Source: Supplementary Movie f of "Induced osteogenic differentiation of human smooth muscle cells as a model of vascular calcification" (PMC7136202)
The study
The authors isolate primary SMC from diseased human arteries, compare them with commercial SMC from a healthy coronary artery, and test how culture medium and donor affect marker expression, contractility, proliferation and response to osteogenic stimulation.

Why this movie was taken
It belongs to a contraction assay in which cultures are stimulated with 10 µM carbachol and filmed for about 15 min at 37 °C and 5% CO2. Movies a–f show cells in their own expansion medium. From the order, this one should be donor ID6 (pathologically altered artery) in M199 plus supplements (FGF, EGF, insulin, ascorbic acid); the donor is not printed in the frames. Single panel, greyscale transmitted light, no fluorescent marker, 5× or 10× objective. The printed clock runs from 0 to 14 min 4 s; about 20 distinct images, so roughly 45 s apart (inferred). Scale bar 250 µm. The exact moment of carbachol addition relative to the first frame is not stated.

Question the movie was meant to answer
Does the area or shape of individual cells change during carbachol stimulation, and if so, in which cells and by how much?

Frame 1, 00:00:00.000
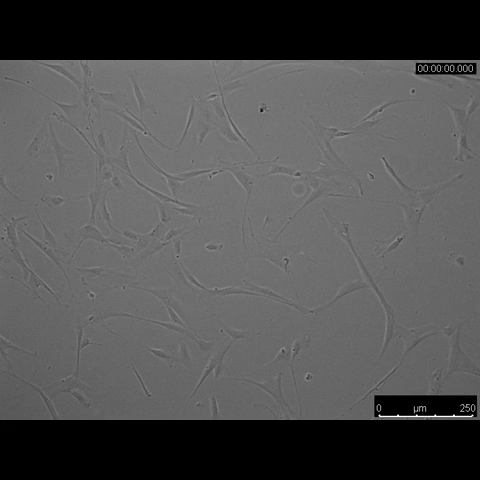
These are arterial smooth muscle cells, probably from a diseased donor artery (ID6), growing on plastic without the endothelium and matrix that surround them in the vessel wall. Each cell carries actin–myosin bundles anchored to the substrate through focal adhesions. Carbachol should engage muscarinic receptors, mainly M3, which act through Gq and IP3 to release stored calcium; calmodulin then activates myosin light-chain kinase, and RhoA can sustain the tension. In an intact artery, carbachol usually relaxes the muscle through endothelial nitric oxide, so this assay tests the muscle's own response. A cell that shortens must pull in its edges or tear adhesions loose, so loss of spread area is the readout. Strong adhesion could hide tension, and cultured smooth muscle often loses receptors and contractile proteins.

At clock zero the cells are spread and well attached: most are thin spindles, many drawn into tails over 100 µm long, while others are broader and multipolar. They are subconfluent, touching in loose chains with open substrate between, a shape and density that fit a proliferative, migratory state in growth-factor medium, though morphology alone cannot prove it. A few small, compact, refractile bodies are probably rounded or dying cells or debris. One frame cannot show contraction; it supplies the baseline outlines.

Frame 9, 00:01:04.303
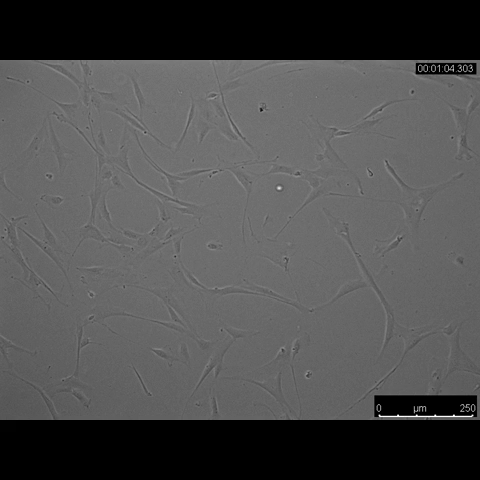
Within the first minute one cell clearly pulls in an edge while almost all others hold their outlines, so there is no culture-wide contraction yet. The large multipolar cell at the right draws one arm toward its body by about 13 µm, while the tip of its opposite arm stays put. That asymmetry suggests tension is winning at one weaker set of adhesions. The compact cell at the far left keeps its angular body and its thin, ruffled side process, and the overlapping cells in the upper centre-right keep their thin sheets and tails.

Calcium release and myosin light-chain phosphorylation usually take seconds to a minute, so an early carbachol response is possible in the one cell that moves. Spontaneous tail retraction in a migrating cell, or a reaction to fluid addition, would look the same, especially as the addition time is unknown. The long spindles keep their length, which means either little added force or adhesions that are resisting it.

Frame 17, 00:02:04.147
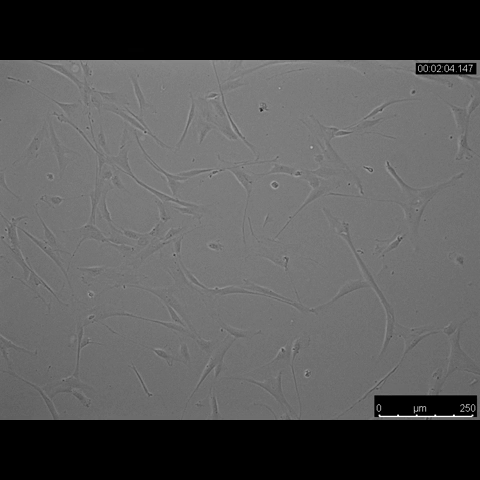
The culture still shows no collective contraction at two minutes: long spindles keep their lengths and chains of touching cells keep their contacts, so any added actomyosin tension is not yet enough to shorten most cells against their adhesions. The retracting arm of the large multipolar cell at the right comes in by about another 5 µm, less than half its first-minute pace, while the opposite tip holds. A fast start followed by slowing is what a process under tension does as it relaxes after part of its anchorage has yielded; continued myosin pull against slipping adhesions would also fit.

The compact cell at the far left keeps its process, and the overlapping cells in the upper centre-right keep their thin sheets and tails.

Two small refractile bodies shift while adjacent spread cells stay put, so they are probably loose or weakly attached, and their movement says nothing about contractility.

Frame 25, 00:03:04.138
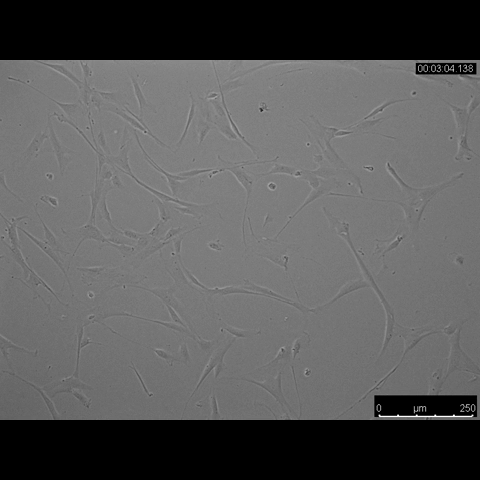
Most of the culture still holds its spread area at three minutes, but one small, compact cell at the far left now pulls itself in. Its end facing the neighbouring chain withdraws by roughly 15 µm, and its body turns into a thicker, more refractile oval, while its opposite, ruffled end and the spread cells around it stay put. The one-sided movement makes a pure focus effect unlikely. Tension probably beat a few weak adhesions: a cell with so little spread area has few anchors. Carbachol-driven myosin activation could do this, but so could ordinary tail release in a migrating cell or early rounding and detachment.

The large multipolar cell at the right goes on drawing in the same arm by about 4 µm, with the opposite tip still in place, so its retraction has slowed to a creep without spreading through the cell. The long spindles keep their ends and contacts, which again fits either weak receptor signalling or adhesions strong enough to hide added tension.

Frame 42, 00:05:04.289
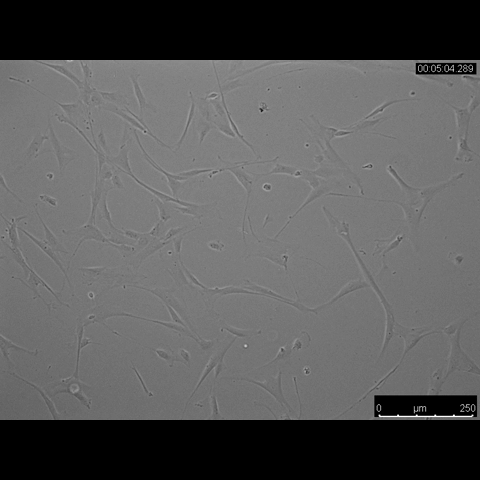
By five minutes a few thinly anchored cells are releasing or retracting their processes, mostly within the last minute, while the long spindles still hold their ends. Low in the field, a thin vertical tail and the cell body above it, which met end to end, part company: the tail loses roughly 30 µm from its upper end, and the body above pulls its own tapered process up and compacts. Recoil in both directions suggests the junction between two tensed cells broke. Near the spindle with the long connecting process, a small cell draws in from a faint, narrow outline to a compact, refractile body. The connecting process itself stays a barely visible strand, as at the start, now with a small bead on it.

Actomyosin tension overcoming small adhesions would explain these releases, and sustained Rho-kinase signalling after carbachol could contribute, but ordinary tail release or early detachment remains possible.

The far-left compact cell stays oval and drawn in. The large multipolar cell creeps on, its arm tip coming in by about 9 µm over two minutes while its opposite tip holds.

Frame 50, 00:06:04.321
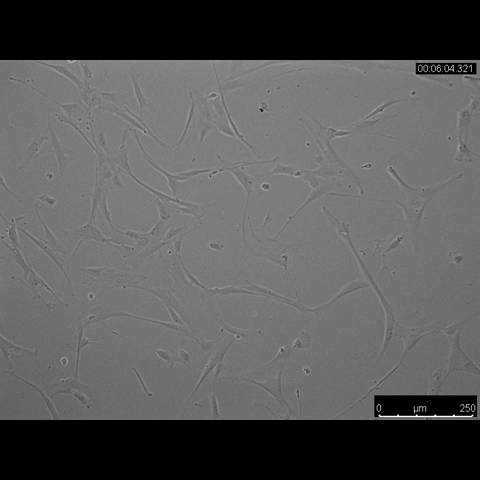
Retraction remains local: a few thin processes shorten while the long spindles and their chains keep their length. The clearest case is the thin vertical tail low in the field, which loses roughly another 35 µm from its upper end while its lower end stays put. That free end is now thicker, as expected if an anchor has let go and cytoplasm gathers as the process recoils. The broad cell at the upper right edge also narrows, with its thin outer corner and arm drawn in. Stored tension or myosin pull beating small adhesions would explain both; carbachol may add to it, but normal tail release would look the same. The multipolar cell's arm creeps in by only 2–3 µm.

The long connecting process still runs as a faint, unbroken strand to its spindle, so it has not released.

A rounded body has travelled about 75 µm off the broad cell at the lower left, too far in a minute for crawling, so it is probably floating or barely attached.

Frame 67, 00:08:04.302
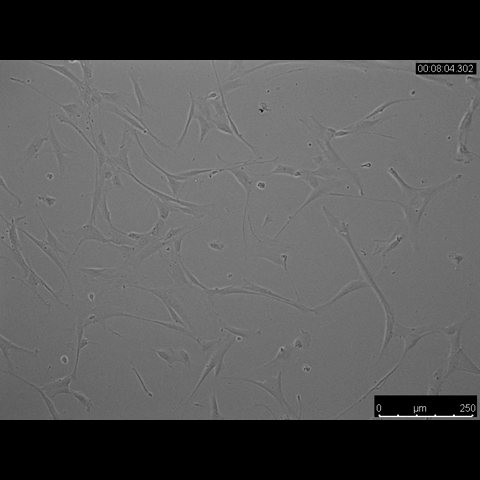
Retraction is still confined to individual cells at eight minutes, but two broad cells now lose area, both between six and seven minutes. The broad cell at the upper right edge draws its upper body into a narrower, more refractile mass joined to the lower foot by thin strands, and it changes little afterward. Its foot stays put and even edges slightly outward, so lateral adhesions probably failed while the foot kept its grip. The broad cell at the lower left, at the foot of the vertical spindle, loses the thin flap on its free side: that margin withdraws by roughly 45 µm and becomes smoothly concave, the shape a tensed edge takes between remaining anchors. By eight minutes a thin sheet in the upper-middle group also gives way to such an edge. Myosin tension would do all this, whether carbachol-driven or not.

The thin vertical tail low in the field loses about another 15 µm over two minutes, slower than before, as expected when stored tension is spent. The long connecting process beside the small compact cell is hard to trace along its full length, which focus may explain.

The long spindles keep their length and the multipolar arm creeps in by about 4 µm, so the culture as a whole shows no shared shortening.

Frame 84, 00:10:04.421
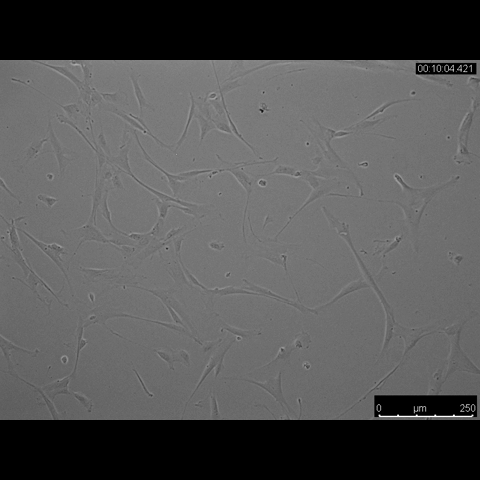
Three cells now give way, while the long spindle chains keep their length. Between nine and ten minutes, the large multipolar cell at the right pulls its arm in by about 20 µm, and the tip becomes rounder and more refractile. Its pace had fallen to 1–2 µm per minute, so a slow creep turns into a sudden slip; its opposite tip gives only about 6 µm over two minutes. One adhesion cluster probably failed and let this arm recoil and thicken, which fits tension working against anchors better than steady crawling.

Earlier, by nine minutes, the slender cell at the far left beside the long spindle loses its upper process and gathers into a compact, refractile body near its lower end, shortening by roughly 80–100 µm. A small remnant stays where its upper tip was, as when a recoiling process tears away from its anchor. Beside the spindle at the lower left, a small cell loses its last thin side process and compacts against the spindle. Focus alone is unlikely, because neighbouring outlines persist.

Sustained Rho-kinase and myosin activity after carbachol could drive these events, but their scatter in time equally fits spontaneous tail release, and early rounding and detachment is possible for the two small cells.

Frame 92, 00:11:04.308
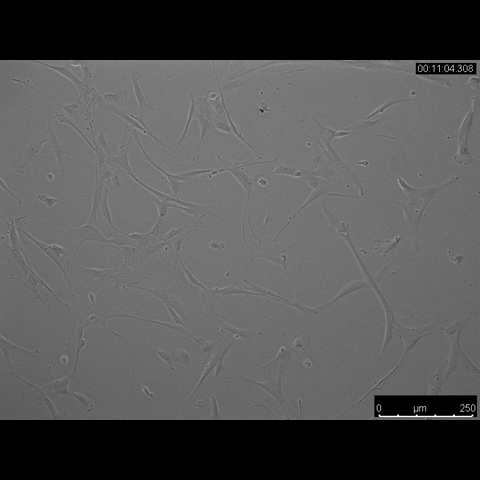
A slender, isolated cell low in the field recoils between ten and eleven minutes, shrinking from a straight strand of roughly 90 µm to a thick, refractile stub of 30–40 µm. Its lower end stays close to its old position and a small remnant stays behind at the old upper end, so the upper anchor probably tore and stored or myosin-driven tension pulled the cytoplasm toward the remaining adhesion. Because the stub is thicker and brighter-edged while neighbours keep their outlines, focus is an unlikely cause; early detachment remains possible.

The large multipolar cell at the right draws its slipping arm in by another 18 µm or so, nearly as far as in the minute before, while its opposite tip shifts by only about 3 µm. The failure therefore runs over two minutes, more like adhesions yielding one after another than a single snap. The faint far part of the long connecting process at the lower left is also lost, which could be release or focus.

The long spindles still hold their ends. Carbachol may promote these releases, but their scatter argues against a synchronized contraction.

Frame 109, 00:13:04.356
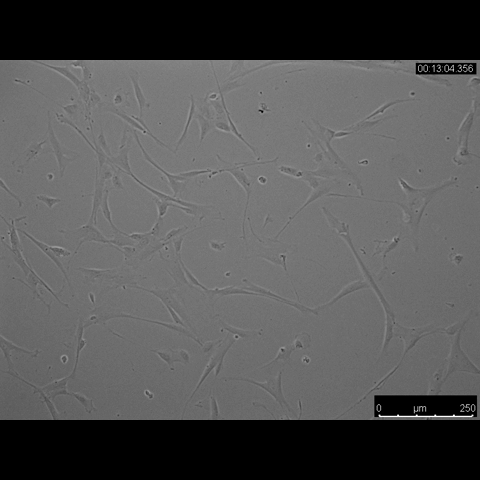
Single cells keep losing their hold while the connected spindles stay taut, and two of them give way between twelve and thirteen minutes. In the upper centre, a cell that reached toward the neighbouring chain keeps that thin process at twelve minutes, then retracts it by roughly 30 µm and becomes a compact, bright-edged bar, still in contact with the cells on its opposite side. One anchor or cell contact probably failed and tension drew the cytoplasm inward. In the upper left, a small polygonal cell pulls its inner end in and thickens by twelve minutes; a minute later its outline is replaced by a rounded body ringed by small remnants where the cell's thin margin had been. Those remnants favour rounding up in place, although a floating cell landing there is not excluded.

The recoiled stub low in the field shortens a little further and becomes lobed, so rounding and detachment now looks at least as likely as contraction.

The long spindles keep their ends and the multipolar cell's arms nearly hold again, moving about 3 µm. Thirteen minutes without shared shortening suggests that any carbachol-driven force is weak, or is resisted by firm adhesions.

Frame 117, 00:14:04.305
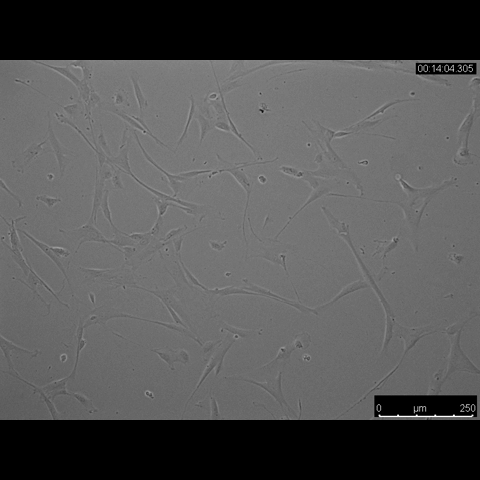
The recording ends with the long spindles holding their ends and contacts, so no shared shortening appears in fourteen minutes. A round, pale body about 15 µm across now sits on the retracted arm of the large multipolar cell; it is probably a loose body, not a bleb. It passed over the lower edge of the same cell a minute earlier, and a similar out-of-focus body was drifting in before that along one continuous path at a little over 100 µm per minute. It is not contraction, and the arm beneath it moves in by no more than 2–3 µm. The opposite arm tip shifts by only about 2 µm.

The small upper-left cell stays rounded, with remnants still around it, which strengthens rounding up over a floating cell passing across it; whether it is contracting, detaching or dying cannot be told. The upper-centre cell stays a compact bar. The faint far part of the long connecting process seems to return, favouring focus over release.

Overall, a minority of cells lost substantial length or area, but no synchronized carbachol response is evident. Without an unstimulated control, their retractions cannot be assigned to carbachol.

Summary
These cultured arterial smooth muscle cells, probably from a diseased donor, balance actomyosin tension against adhesion to plastic. Carbachol should raise that tension through M3 receptors, calcium and myosin phosphorylation, none of which this movie measures. A cell loses area only when its anchors give way.

At 0 min the cells are subconfluent spindles and multipolar cells. Retraction then appears in scattered cells. The multipolar cell at the right starts in the first minute, slows to a creep, then slips between 9 and 11 min. The far-left compact cell draws in by 3 min; a vertical tail low in the field shortens by roughly 80 µm or more, mostly between 4 and 6 min; the upper-right and lower-left broad cells lose margins by 7 min. A slender far-left cell recoils by 9 min and a slender cell low in the field by 11 min; an upper-centre cell draws in a process and a small upper-left cell rounds up by 13 min.

Most long spindles keep their lengths. One upper-left tail tip creeps steadily inward, by about 28 µm over the movie.

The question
The movie answers partly. Individual cells clearly change shape, but most change little, and no synchronized contraction appears. Comparing 0 and 11 min, the slender low cell falls from about 95 to 30–40 µm, and the upper-right cell narrows. The multipolar cell's arm tip ends about 80 µm inward, while its opposite tip moves about 20 µm, mostly after 8 min. A coarse contrast-based estimate of total cell-covered area stays within about 5% of its starting value; it is blunt, because cells that compact also gain contrast, so true areas would need outlines traced cell by cell. Without an unstimulated control or the addition time, carbachol cannot be credited, and tension without shortening would be missed. Weak or patchy responses would be no surprise: cultured human coronary smooth muscle cells express little M3 receptor, and many show no calcium response to carbachol (PMC8446542).

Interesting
1. Retracting cells often leave a remnant at the old tip or margin, as do the far-left and low slender cells and the upper-left cell that rounds up. This suggests tearing away from anchors, not orderly disassembly. Moderately sure. Test: membrane and paxillin labels before and after carbachol, with a vehicle control.

2. The far-left compact cell draws in by 3 min, then becomes angular again from about 10 min, and the upper-right cell's foot edges outward by roughly 10 µm while its body narrows. Some cells may thus be re-spreading or protruding, which argues for migratory turnover and against irreversible death, although loose attachment or rotation could mimic the first. Low to moderate confidence. Test: membrane label plus viability dye.

3. The multipolar arm moves about 13 µm in the first minute, decays to 1–2 µm per minute by 9 min, slips about 37 µm in two minutes, then nearly stops, as if slow relaxation ended in failure of adhesions. The early decay could follow a disturbance just before recording, such as drug or fluid addition. Moderately sure of the timing, less of the mechanism. Test: paxillin imaging with traction force microscopy, with and without Rho-kinase inhibition; atropine would test muscarinic dependence.

